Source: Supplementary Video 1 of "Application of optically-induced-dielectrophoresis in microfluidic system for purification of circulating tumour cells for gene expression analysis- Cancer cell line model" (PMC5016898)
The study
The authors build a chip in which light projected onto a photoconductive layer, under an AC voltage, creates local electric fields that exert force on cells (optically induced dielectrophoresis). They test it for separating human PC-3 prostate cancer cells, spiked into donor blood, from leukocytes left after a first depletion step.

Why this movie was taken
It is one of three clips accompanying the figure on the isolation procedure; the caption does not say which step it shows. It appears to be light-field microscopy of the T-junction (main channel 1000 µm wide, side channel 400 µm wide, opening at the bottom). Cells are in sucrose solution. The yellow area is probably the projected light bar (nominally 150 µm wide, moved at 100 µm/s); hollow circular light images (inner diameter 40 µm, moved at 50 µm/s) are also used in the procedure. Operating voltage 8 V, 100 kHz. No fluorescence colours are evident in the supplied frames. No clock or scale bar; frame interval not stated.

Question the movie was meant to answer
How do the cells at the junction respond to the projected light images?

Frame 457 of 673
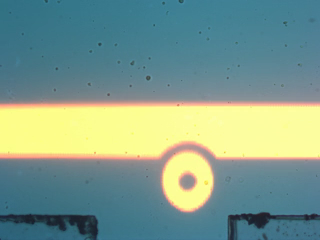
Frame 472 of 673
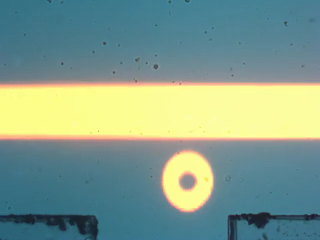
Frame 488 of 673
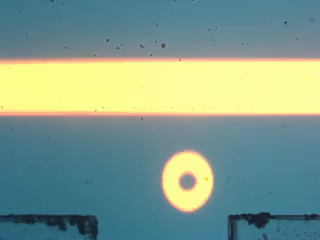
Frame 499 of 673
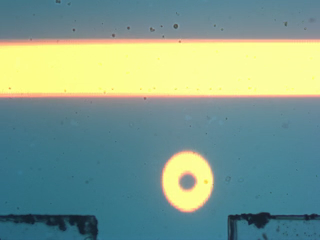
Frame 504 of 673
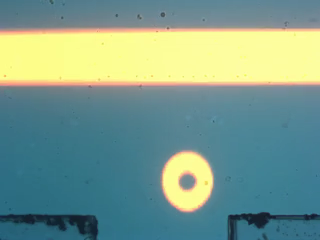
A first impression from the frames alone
Bodies of different size and stain collapse into one front about 40-50 µm ahead of the light. Seen: at about 472 the large CD45-negative cell and several small bodies lie at clearly different distances from the bar. By about 498 they form a shallow row nearly parallel to its edge and keep retreating at the bar's speed; the large cell is still about 45 µm ahead at 511. Bodies farther out move little until the front nears them, as in a snowplough. Established: dielectrophoretic speed should grow steeply with radius, and an intact cell in sucrose near 100 kHz should be drawn to light. Inference: a standoff shared across sizes and stains points to outward fluid motion at a particular height (electrothermal or light-driven electro-osmotic circulation) rather than negative polarisation of one cell type. The background mentions only force on cells, so this hidden flow could limit which cells the bar collects.

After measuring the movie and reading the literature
Light bar pushes a few cells, overruns more
As a bar of light sweeps up the channel, 4 of 28 followed cells or clumps are held ahead of it while 11 pass into the light, which fits the source paper's own pushing of dead cells and pulling of live ones better than one common fluid flow, though neither cause was tested in this movie.

No tracer, height, voltage-only or viability test exists in this movie, so the cause of the pushing is untested. What can be tested is whether bodies ahead of the bar behave alike, as a common outward flow at one height requires.

A row is there, but it is a minority. Of 28 followed bodies, 4 are held ahead of the edge, at median gaps of 12.5, 10.4, 11.3 and 9.4 pixels, about 28-38 um. Eleven are followed across the edge, 7 are last seen within 4 pixels of it and 6 are lost earlier. One small body was already being pushed at frame 421, so there is no single collapse. A body larger than two of the held ones joined the row and was overrun; another rode on the edge.

Approach is mixed as well. Of 19 bodies reaching the edge zone, 6 moved towards the bar, 7 backed away and 6 did neither. One pair, about 15 um apart sideways and at nearly equal gap in frame 481, split within four frames: one entered the light, the other stayed ahead. A common flow at one height would not do this; a flow that varies with height could.

Three results count against my reading. Some small isolated bodies also back away before being overrun; darkness, a rough measure of size, does not predict retreat (Spearman 0.10, n=27, with cut tracks); and the 4 held bodies do keep similar gaps. I therefore put it at about 70%.

The source paper already offers a cause. It says one bar pulls live and pushes dead leukocytes, with limits of 250 and 116 um/s, and runs the bar at 100 um/s. Near the pushing limit, weakly repelled bodies should back away and then be overrun (inference). Cells carrying magnetic beads from depletion are another candidate; the same laboratory later showed beads repelled by light. Similar gaps need no flow: repulsion grows with radius squared but falls nearly exponentially with distance, so gap varies only with the logarithm of size. A toy field with assumed parameters gives 8-11 um for a threefold ratio near the floor, against a range of about 10 um seen.

In the clinical movie, 3 of 33 bodies retreat by more than 5 pixels and all 3 are then overrun; no lasting row forms. Three other movies cannot test it.

Figs 2, 4, 5 and S2 were viewed; none plots the gap. The pushing is real and expected; the shared front is partly real; the hidden flow is unsupported but not excluded.

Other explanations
1. Outward electrothermal or electro-osmotic flow as the main cause: about 12%. For: bodies of different size are pushed; 7 of 19 back away, some small and isolated; no size dependence of retreat (n=27). Against: 6 of 19 move towards the bar, one pair 15 um apart splits, one body sits on the edge, no lasting row in Video 4. Flow differing with height is not excluded.
2. Entrainment by the large body and clump: about 8%. For: three of the small bodies that back away (starting x 147, 171 and 135) lie near them. Against: isolated bodies at x about 65, 118, 206 and 245 also retreat.
3. Residual channel flow: under 5%; gives shared sideways drift but no gap to a moving edge.
4. Optical or codec artefact: under 2% for the row; red glow biases the edge by a few pixels and loses faint bodies near it.

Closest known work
Nearest: PMC5016898 (source, opened): dead leukocytes pushed and live ones pulled by the same bar. Left over: only the gap itself and the split of fates in one movie, which is a measurement, not a new effect.
PMC7438881 (passages read): same laboratory, 10 Vpp and 3 MHz; magnetic beads repelled, cells attracted; gap not seen in those passages.
PMC6266761 (passages read): dark ring images used to repel leukocytes; cites a live/dead ODEP separation paper.
PMC10972513 (passage read): 10 Vpp, 250 kHz chosen for attraction and for lack of electrothermal effects reported by others.
PMC8645848 (passages read): its abstract reports lower viability after 2-4 h in sucrose.
PMC10669672 (passages read): bacteria isolation, no bearing on the gap.
PMC8306084 (search result only): light-actuated electro-osmosis in a mixer.

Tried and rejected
Size alone decides who is pushed: not supported (Spearman 0.10, n=27; a body of darkness 270-300 was overrun). Stain identity of pushed bodies: back-tracking to the fluorescence failed for many and was not used, so the 'different stain' part is unverified. First tracker lost bodies in the red glow; row-median subtraction recovered many, but 13 of 28 tracks still ended close to or short of the edge. Frozen frames: none in the sweep. My first draft said about five bodies were held and that most of the rest entered; the recount gives 4 held and 11 of 28 followed across, and it wrongly placed the retreating small bodies only beside the large ones.

